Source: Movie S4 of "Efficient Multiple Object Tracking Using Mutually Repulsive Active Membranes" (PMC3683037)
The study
The authors develop a computer-vision method that follows many objects at once, modelling each as an open elastic contour that repels its neighbours. They apply it to walking Drosophila and to gliding Myxococcus xanthus, a rod-shaped soil bacterium that moves along solid surfaces.

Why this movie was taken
It is the raw image sequence used for the bacterial tracking test, without contours or preprocessing. M. xanthus cells (strain DZ2) are confined between an agarose gel and glass so that they form a single layer. Imaging is bright field, with no fluorescent marker: cell bodies appear dark, surrounded by a bright halo, and contrast between tightly packed neighbours is poor. Single panel; the field is 41 x 41 µm (512 x 512 pixels) and contains about 200 cells at the start. Cells can leave the field at its borders. The recording was made at 1 frame per second for 2000 s; the 400 frames here match one frame in five, about 5 s apart. No clock or scale bar is printed.

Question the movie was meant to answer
How do individual cells in a dense single layer move over time, in path, direction and speed, and how does their arrangement relative to neighbours behave?

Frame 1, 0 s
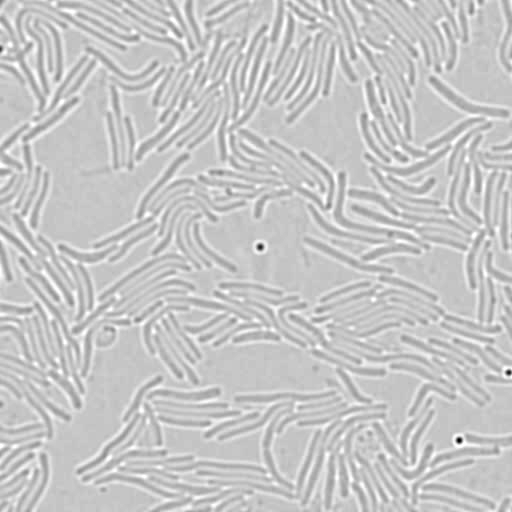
This is a single layer of *Myxococcus xanthus*, a flexible, rod-shaped soil predator that travels along its long axis without flagella. From other work, two engines drive it. In gliding, Agl-Glt complexes assemble at the leading pole, grip the surface and push the cell forward, while slime is left behind. Type IV pili extend from the same pole, attach and retract, mostly pulling grouped cells. The small GTPase MglA marks the leading pole. Every several minutes, under Frz control, it relocates to the opposite pole, so the cell reverses without turning around. The recording will test how these single-cell rules play out in a crowd, where neighbours constrain each path.

Here the cells, mostly about 4-8 µm long, have already sorted into rafts of side-by-side rods. Orientation is shared within each raft but shifts between rafts, as expected when elongated bodies align by contact. Some cells curve sharply with their neighbours, showing how pliable their bodies are. Cell-free gaps separate the rafts, leaving room to advance. Three parallel cells project into one gap, and a faint streak near their ends may be a slime trail. One frame cannot reveal which pole leads or which cells are moving.

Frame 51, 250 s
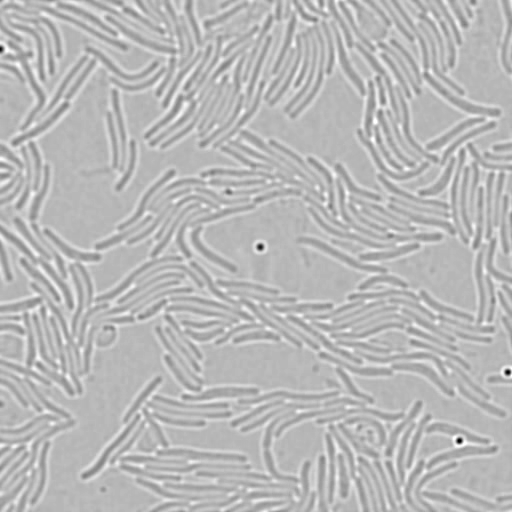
The cells move mostly by sliding lengthwise along their neighbours, so individuals change places while the rafts keep their shared orientation. The motors seem to drive each rod independently: at the lower gap's edge, one cell slides about 3 µm past side-by-side neighbours that barely move or shift slightly the other way. Such rafts therefore share an axis but not a direction.

The clearest traveller is a short, curved cell beneath the U-shaped raft on the right. It glides toward the upright raft, bends up along its side by about 165 s, then backs out by 250 s without turning around. This fits a reversal, probably MglA switching poles, though elastic recoil or pushing by neighbours could contribute. It covers a few micrometres in two minutes, a typical gliding pace.

Of the three projecting cells, only one advances about 2 µm into the gap. The streak beside them stays fixed, consistent with a slime deposit but not proof of one.

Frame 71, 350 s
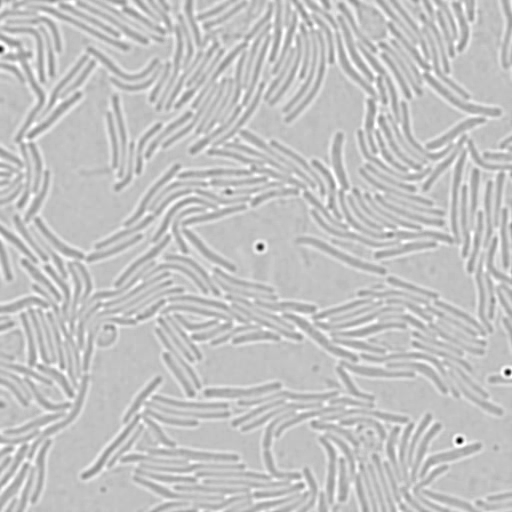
Single cells keep moving at micrometres per minute and become guided by whatever flank they touch. The short, curved cell that backed out of the upright raft keeps going the same way, about 4-5 µm in 100 s, and lines up beneath the U-shaped raft. Such a long, sustained run weakens elastic recoil and favours a real reversal, with the old rear now leading, though polarity proteins are unseen. A neighbour slides into the space it vacates.

Nearby, a cell at the raft's edge pushes its front about 2.5 µm into open space and swings upright as its rear slips free. Motors that push along the body axis cannot steer it, so release from neighbours probably lets the rod straighten and turn.

Contact does the opposite: a long cell at lower left leaves its raft and bends upward along another raft's edge, linking the two. Another slides about 3 µm out of the upper raft to join the three projecting cells. Rafts thus exchange members without dissolving.

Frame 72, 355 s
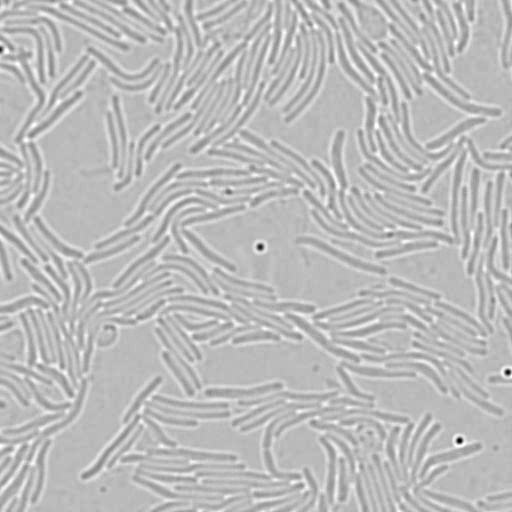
The layer hardly changes over these 5 s: the rafts keep their shape, no cell visibly changes raft, and no reversal can be identified. That is expected from the pace already seen, since a rod gliding at micrometres per minute covers only about 0.1-0.3 µm in this time, a small fraction of its length.

A few cells do creep that far, and they do so lengthwise. The upright cell above the central gap, apparently the one that recently swung free, extends about 0.2 µm farther into open space. On the gap's left side, a rod and its neighbour edge away from the gap, while a long cell below it slides outward and down the other way. Cells projecting into the gap stay essentially still, so free space alone does not make a cell advance. Probably each cell's motor activity and adhesion, together with contact, set its pace, but this interval cannot separate them.

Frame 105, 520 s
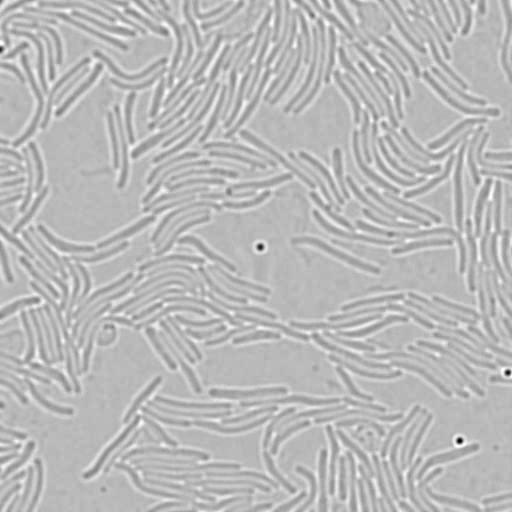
The rafts keep trading members, and cells reach, leave and rejoin flanks without dissolving the local order. The cell that swung upright above the central gap keeps following its upper end, leans over by 380 s, crosses about 3 µm of open surface and settles along the flank of the raft to its right by about 440-465 s. A second cell then noses out of the raft edge near where the first stood. It may be following slime, which *M. xanthus* cells are known to track, but a shared exit would look the same.

In the left-hand gap, the projecting cell that had advanced now reverses. It holds still until about 370 s, then backs out along its own length by about 3.5 µm in 110 s (2 µm/min) without turning, while the longer cell beside it slides about 1 µm the other way. So abrupt and sustained a switch favours a new leading pole over recoil or dragging. The curved rod bridging to the left-hand raft also turns back near 410 s, and the lower-left bridging cell withdraws lengthwise by about 440 s, so that link was temporary.

Along the central gap's left side, the raft's lower cells slide back about 2 µm and pack into nested arcs. Their flexible bodies apparently take up their neighbours' curvature.

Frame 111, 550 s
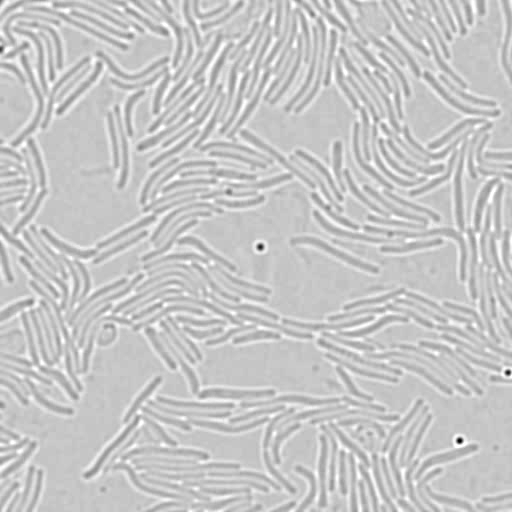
Neighbouring rods keep sliding in opposite directions while sharing one axis, so local alignment persists through the traffic. Beneath the U-shaped raft, a cell glides about 0.9 µm away from the upright raft, while the rod just above it slips about 0.6 µm the other way, bending down along that raft's flank. Where two rafts meet below the central gap, another pair creeps past each other more slowly. Such opposed motion argues against drift of the whole layer and fits rods whose leading poles point in opposite directions.

The second cell that nosed out above the central gap advances another 0.6 µm or so. In the lower gap, a rod also covers about 0.9 µm and reaches the end of an upright cell, a pace near 2 µm/min. By contrast, the isolated cell in the central gap hardly moves. Crowding therefore cannot alone explain slow cells; weak propulsion or strong adhesion could, but neither is visible. No reversal is clear in these 30 s.

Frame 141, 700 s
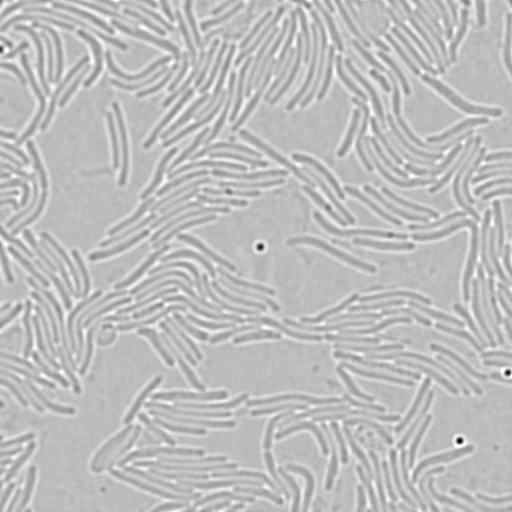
Cells along the gap's left-hand side remodel its border by sliding in opposite directions on one another. From the raft facing the gap, a rod slips about 4 µm down the raft's edge, fastest in the first 50 s. It stops near 685 s and has backed up about 0.4 µm by 700 s, probably the start of a reversal. A second rod comes down from the upper raft and falls in end to end behind it; slime or guidance by the raft's flank would both explain this file. Meanwhile the curved cell bridging to the left-hand raft glides the other way, about 4.4 µm (1.8 µm/min). It pulls free, straightens and lines up beneath the outgoing cells, as an elastic rod would once released.

Above the central gap, the second cell repeats the first's route to the flank on its right. The projecting cell already backing out of the left-hand gap withdraws about 3 µm more and nests in a curved raft, while its two former neighbours barely move.

At the lower raft's left end, a rod loses its shape. Between 560 and 565 s its free pole rounds into a pale bulge, which spreads until the cell is a pale, swollen spindle by 700 s. That fits a wall failing locally under turgor. With a wall-synthesis inhibitor, *M. xanthus* loses rod shape through wall degradation, especially at the poles (PMC10475089), but the cause here is unseen.

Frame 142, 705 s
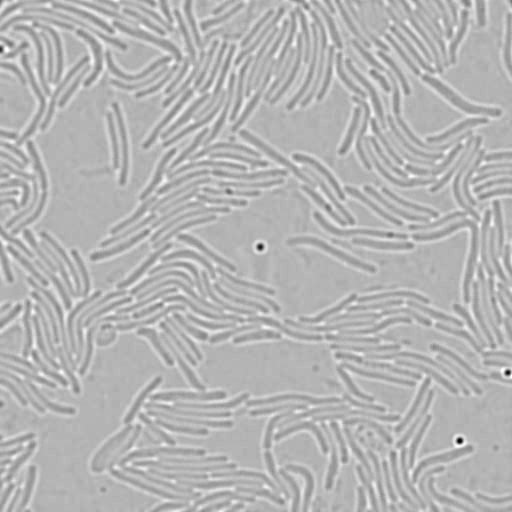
The layer keeps its rafts and contacts over these 5 s, but opposed gliding continues at the border of the left-hand gap. The rod leading the file now retreats up the raft's edge by about 0.2 µm (roughly 3 µm/min), retracing the path it took down. A retreat as fast as this, beginning after a brief stop, fits a reversal better than recoil. The second rod, behind it, creeps down by at most about 0.1 µm, so the two slide in opposite directions on the same flank.

The curved cell that pulled free from the left-hand raft still travels away from it, but it has slowed to about 0.1 µm in this interval (near 1 µm/min). In the raft below the lower gap, side-by-side rods also slip slightly in opposite directions, as expected if their leading poles point opposite ways. The two projecting cells and the isolated cell barely move.

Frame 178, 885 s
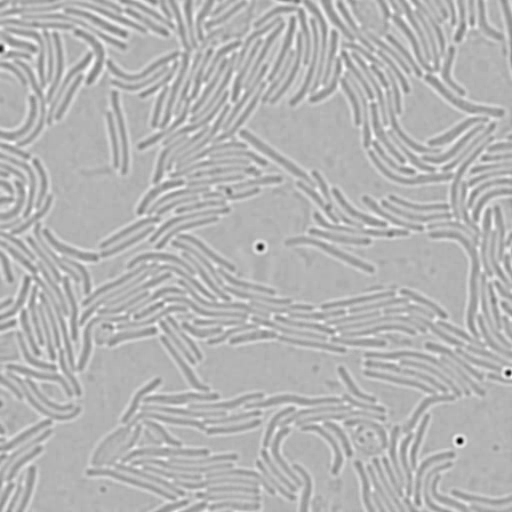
Cells open and remake links between rafts by gliding out along one flank and bending onto the next, and two do so by reversing. The curved cell that had left the left-hand raft stops by about 725 s, then returns the way it came without turning, roughly 4.5 µm (1.8 µm/min). It meets the lower-left raft near 795 s and curves up along its flank. The rods behind do not keep up, so it probably moves by its own engines rather than being pushed. It bends only on reaching the raft, which supports steering by contact. The file's lead rod meanwhile completes its retreat up the facing raft's edge, about 3.5 µm by 770 s. Such long out-and-back runs favour a switch of leading pole over recoil, though polarity proteins are unseen.

Beside the isolated cell, which still barely moves, a rod slides about 3.5 µm past it along the raft's edge.

The longer of the two projecting cells backs out of the gap by about 1 µm while its partner stays put. It had earlier advanced about 1.5 µm, so a slow reversal is likely, though neighbours could be dragging it.

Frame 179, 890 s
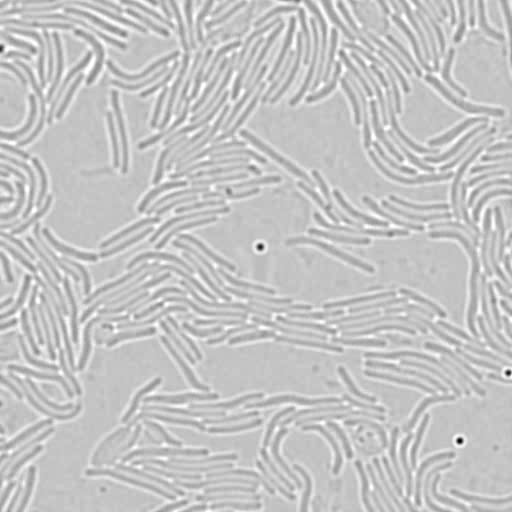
The layer keeps its rafts and contacts over these 5 s, while a few individual cells go on gliding lengthwise by 0.1-0.3 µm, mostly held within the raft. At the edge of the upper raft, above the central gap, a curved rod pushes its free end about 0.3 µm along the raft's border (roughly 3-4 µm/min), while its neighbours' ends hold position.

On the central gap's left side, a bent rod draws its outer end in and slides its inner end about 0.25 µm toward the gap, so the whole body is translating. Rods facing the gap barely move, or slip back by at most 0.1 µm. In the raft below, a long rod at the lower edge slides about 0.2 µm one way while one on the upper edge creeps the other. This again fits independently driven cells with opposite leading poles.

The isolated cell stays put. The rod that curved up the lower-left raft creeps about 0.1 µm farther, and the longer projecting cell's slow withdrawal, about 0.05 µm here, is too small to judge from one interval. No reversal can be identified.

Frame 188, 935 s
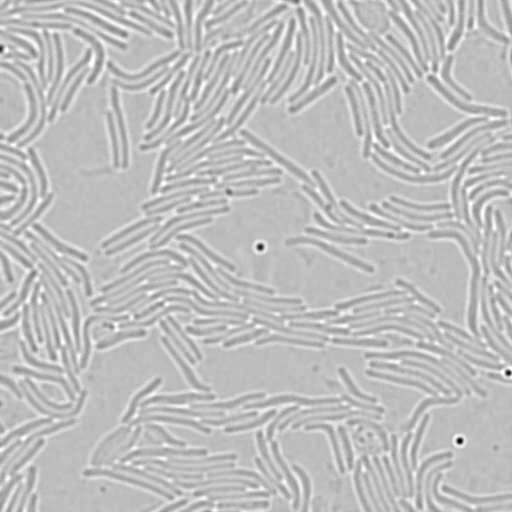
Rods at the raft edges slide off curved contacts and straighten. The rod at the upper raft's edge, above the central gap, keeps gliding the way it was already going. It travels about 1.5 µm (2 µm/min), slips off the neighbour that had bent it and projects nearly straight across the ends of the rods beside it. Both ends advance, so propulsion moves the cell, while straightening probably reflects release of elastic bending.

Among the bent cells below the lower raft, one hooked rod slides about 1.4 µm downward and uncurls as its neighbour slips a similar distance upward. Opposed sliding thus changes cell shape as well as position.

At the lower-left raft, the rod bridging to the file moves about 0.8 µm farther into the raft and comes to rest by about 925 s. Its rear leaves the file's end and a small gap opens, again arguing that followers do not push it. The longer projecting cell keeps retreating, by roughly 0.4 µm. Its partner and the isolated cell scarcely move.

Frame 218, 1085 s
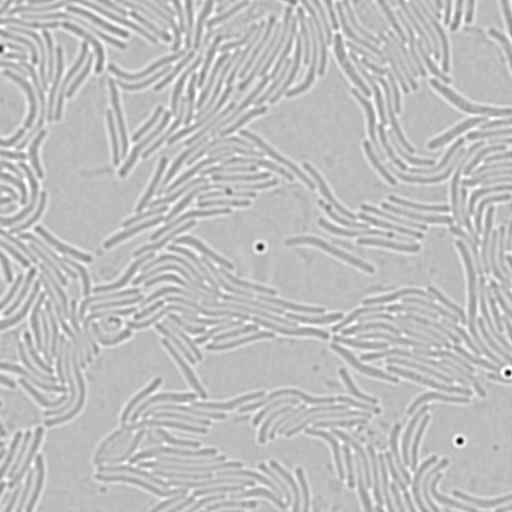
Cells keep rewiring the layer by gliding into and out of contacts, breaking some bridges while building others. The upper raft's edge rod continues its run, sliding about 6 µm (2.4 µm/min) beneath its neighbours' ends and settling along the raft's lower flank. A run this long, well after the rod straightened, favours sustained motor propulsion over elastic release.

Next to the isolated cell, the rod that had slid past it now goes back the way it came. It pauses until about 955 s, then glides steadily about 4 µm toward the group on its right without turning, a likely reversal. The isolated cell neither follows nor shifts, so whatever holds it is probably its own weak motor activity or strong adhesion.

Below the central gap, a rod leaves its raft's lower edge, slides about 3.5 µm and forms a slanting link to the narrow junction between two rafts. At lower left, the opposite happens: rods pull apart into nested arcs and a separate upright bundle. The longer projecting cell withdraws another 0.8 µm or so, while its partner barely moves.

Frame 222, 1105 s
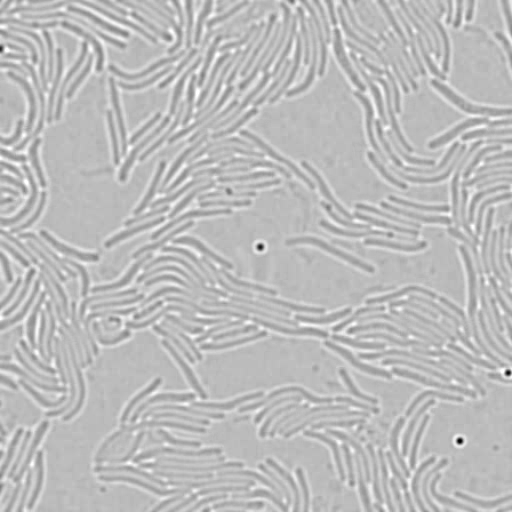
Several rods keep gliding at 1.5-4 µm/min while their neighbours stay still or move the other way, so the traffic remains cell by cell. The quickest visible change is in the lower-left nested arcs: the outermost curved rod withdraws its lower end by about 1.4 µm along the arc, while the rod inside it barely moves. Below it, one rod of the upright bundle slides about 0.7 µm up past its partners.

At the edge of the left-hand gap, the rod that had come to rest against the lower-left raft now goes back the way it came, by about 0.5 µm, nearly closing the space to a stationary rod's tip on the facing raft. Its rear follows, which argues for propulsion rather than simple unbending. It sets off with its former rear in front, so its leading pole has probably switched during the long rest. Type IV pili could help pull it across, but gliding alone would look similar.

The rod leaving the isolated cell continues about 0.5 µm rightward as the rod above it slips left. Under the U-shaped raft, another travels roughly 0.9 µm and bends along the flank. The isolated and projecting cells stay put.

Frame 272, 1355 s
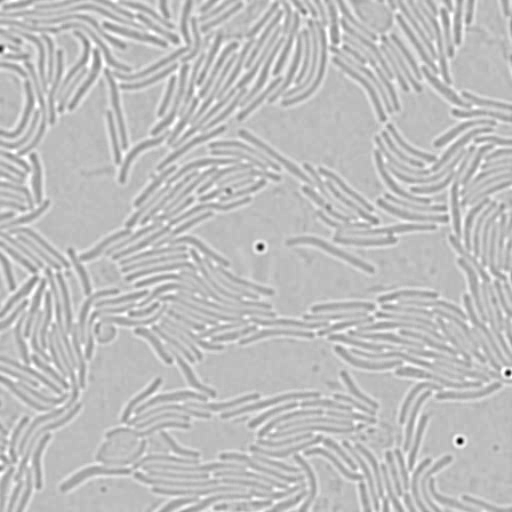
Cells keep carrying themselves between rafts while the links they form break and reform. The rod nearing the facing raft at the left-hand gap meets the stationary rod's tip by 1145 s, slips beneath it, and leaves its old raft by 1230 s. It slides about 4 µm by 1270 s (1.5 µm/min) and aligns with the new flank. Steady motion after contact favours its own propulsion, though pili may have helped. The bent rod it leaves behind straightens upright. By 1355 s a different rod, from the facing raft's edge, reaches back across the space, having set out while the first was still sliding deeper into that raft.

At lower left, rods rejoin the nested arcs to the upright bundle, so that split was temporary. From the lower raft's left end, a rod advances steadily into open space, only about 0.6-0.7 µm/min. Below the central gap, rods slide across the narrow junction and broaden it.

Beside the projecting pair, two rods trade places. One advances until about 1150 s, then withdraws by about 3.5 µm by 1315 s, suggesting a reversal, while its neighbour slides out to the position it left. The isolated cell stays put.

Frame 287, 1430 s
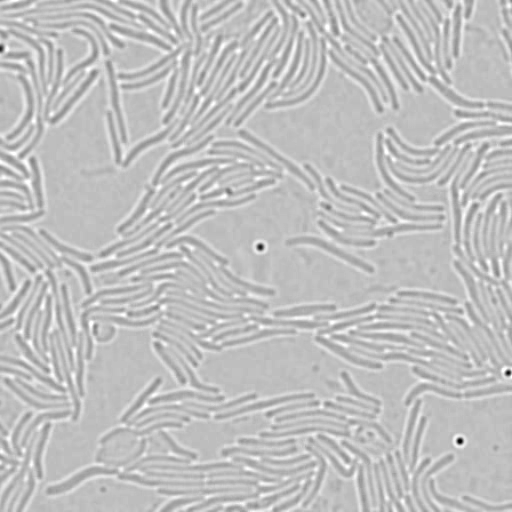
Cells continue to transfer between rafts under their own power. At the left-hand gap, the rod reaching across from the facing raft glides steadily about 4 µm in 75 s (roughly 3 µm/min). It flexes as it leaves its old neighbours, then lines up along the lower-left raft's flank as its rear slips free. The earlier crosser was still inside the facing raft when this one set out, so two cells have crossed the same space in opposite directions. Another rod arrives end to end behind it, and the upright rod's top tilts aside, probably pushed.

Beside the projecting pair, the rod that had slid out beside their tips withdraws about 1.4 µm, mostly by 1405 s, and stops near the pair's ends. The rod straightens meanwhile, so elastic release could contribute to what may be another reversal.

At the junction below the central gap, one rod slides about 3 µm toward the left-hand raft while an upper-edge rod moves about 1.5 µm the opposite way, again showing independent polarity. The lower raft's left-end rod still advances slowly, about 0.9 µm/min; the isolated cell stays put.

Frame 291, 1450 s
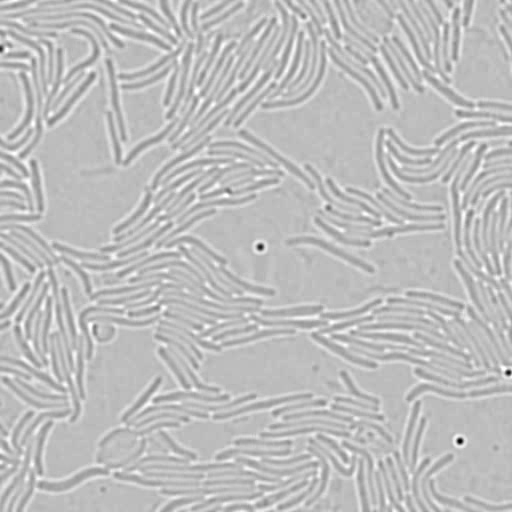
The rod that had just crossed to the lower-left raft at the left-hand gap now glides back the way it came, an out-and-back run like those already made there by other cells. Both ends move toward the facing raft by about 1.2 µm in 20 s, at nearly 4 µm/min once under way, without the cell turning around. The turn takes only about 5 s and the speed then holds. That favours a switch of the leading pole, probably by MglA relocating, over elastic recoil, which should slow as the bend relaxes. The rod that had arrived end to end behind it holds still, while the one beneath slides about 0.8 µm the opposite way. Instead of blocking each other, the moving rods slip side by side, so crossings can run both ways along one contact.

The lower raft's left-end rod speeds up to about 2.5 µm/min, so its earlier slow pace was not a fixed property of that cell. At the junction below the central gap, one rod continues about 1 µm toward the left-hand raft while the rod beyond it shifts the other way. The isolated cell stays put and the projecting pair barely moves.

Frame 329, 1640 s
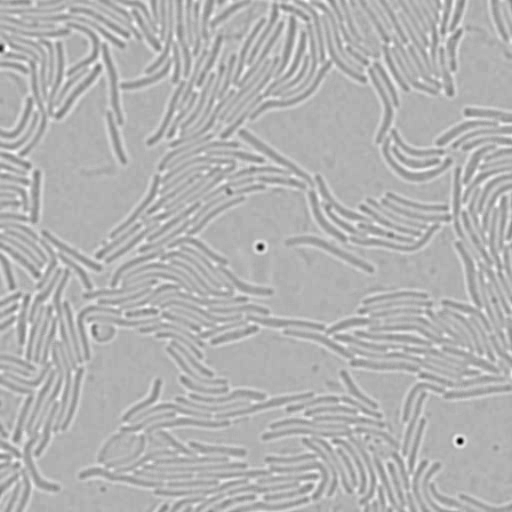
Individual gliding now erases an alignment boundary at lower left. The oblique rods that abutted the upright bundle withdraw by roughly 2-3 µm, mostly after 1515 s, and rods from below slide up into the space, leaving one longer, nearly parallel raft. Withdrawal probably gives the incoming cells room, and side contact then aligns them.

The lower raft's former left-end rod completes its transfer. Its rear slips free by about 1515 s, its front bends up beside this growing raft, and it keeps moving (about 4 µm overall). A second rod then noses out along the same exit by 2-3 µm, which slime-following or shared confinement could explain.

The upright cell flanking the U-shaped raft appears to glide about 5 µm upward (1.5 µm/min), linking to the raft above as another rod retreats there. Below the central gap, sliding rods thin the junction nearly to single file.

The longer projecting cell withdraws another 1.5 µm, at only about 0.5 µm/min; the isolated cell still stays put.

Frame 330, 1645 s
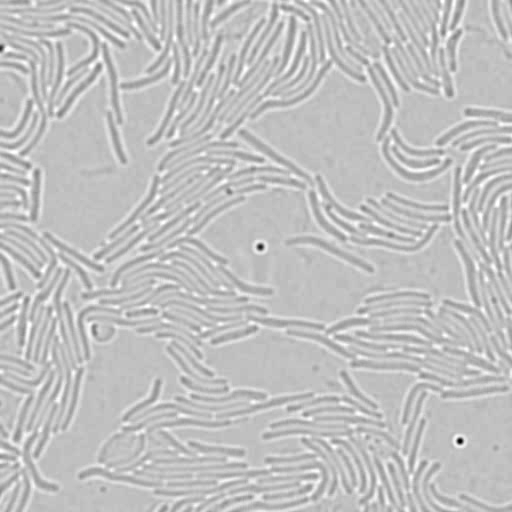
The layer holds its rafts and contacts over these 5 s, while a few rods keep gliding lengthwise by about 0.2-0.3 µm (roughly 2-4 µm/min). At the left-hand gap, the slanting rod that reaches across slides about 0.2 µm toward the facing raft. That raft's outermost rod pushes its tip a similar distance the other way, but the rod beside it stays still. The two are converging from opposite rafts, so each is probably propelled by its own motors, rather than the rafts drifting together.

Below the right-hand raft, the near-horizontal edge rod moves left by about 0.25 µm. Both its ends shift, so the body is translating, not just straightening. At the junction below the central gap, the slanting rod slips about 0.2 µm toward the right-hand raft, while the rod joined to it barely moves.

The longer raft newly formed at lower left keeps its parallel order, with only slight slips. The isolated cell and projecting pair stay put, and no reversal can be identified.

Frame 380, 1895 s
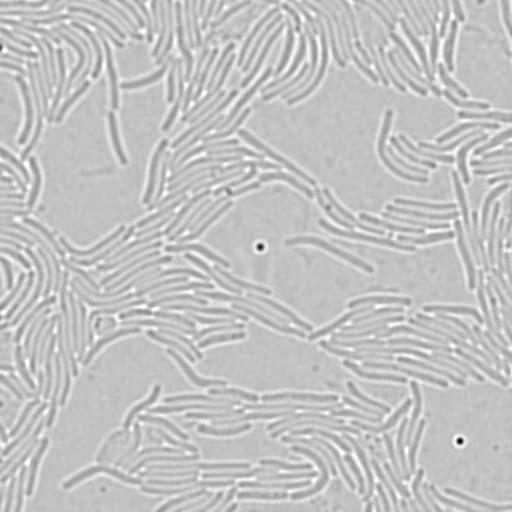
The cells merge two rafts on the left-hand gap's lower side into one broad, gently fanned array. Their rods slide lengthwise into the wedge between them and come to lie nearly parallel, so propulsion closes the gap and side contact probably sets the angle. Meanwhile the facing raft's edge rod slips about 5 µm downward (about 1.2 µm/min) and bends up against the lower-left raft, bridging the two. A rod from the upper raft follows onto the vacated flank, reaching it by about 1810 s. Shared slime or simple guidance by that edge could explain this.

Below the central gap, the single-file link parts by 1770 s, then two oblique rods restore it by 1895 s, apparently different cells. The U-shaped raft loses its bridge to the raft above by 1770 s. Its outer rod glides upward and uncurls, while another bridge forms farther right.

The longer projecting cell withdraws about another 1 µm; the isolated cell still stays put.

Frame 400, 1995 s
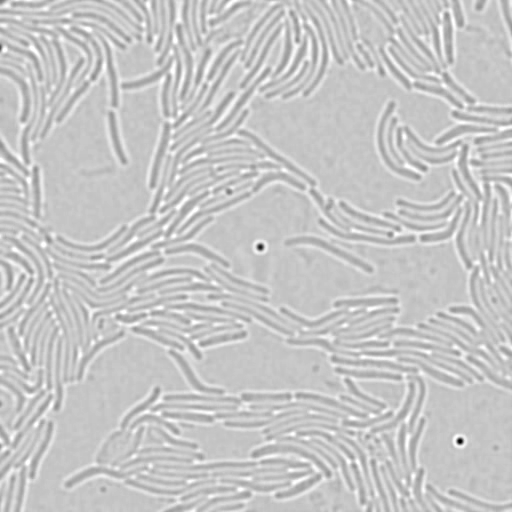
The rod that recently followed from the upper raft onto the facing raft's flank apparently reverses. It glides down about 0.6 µm by 1930 s, then both ends move back up by about 2 µm without the cell turning around. It speeds up to about 2.4 µm/min after 1960 s and its neighbour does not follow, so a switch of leading pole explains this better than recoil or dragging.

Below the central gap, rods from the right-hand raft slide about 2.5 µm leftward and overlap the rods they had met end to end, so a fragile link becomes a broader side contact. Beneath the U-shaped raft, rods curl upward where they touch the upright raft, whose edge cell apparently slides up about 1.6 µm. Contact may steer or drag their ends.

In the bottom raft, a hairpin-bent rod advances about 3 µm and largely unfolds, again showing how elastic these bodies are. The isolated cell and projecting pair stay put.

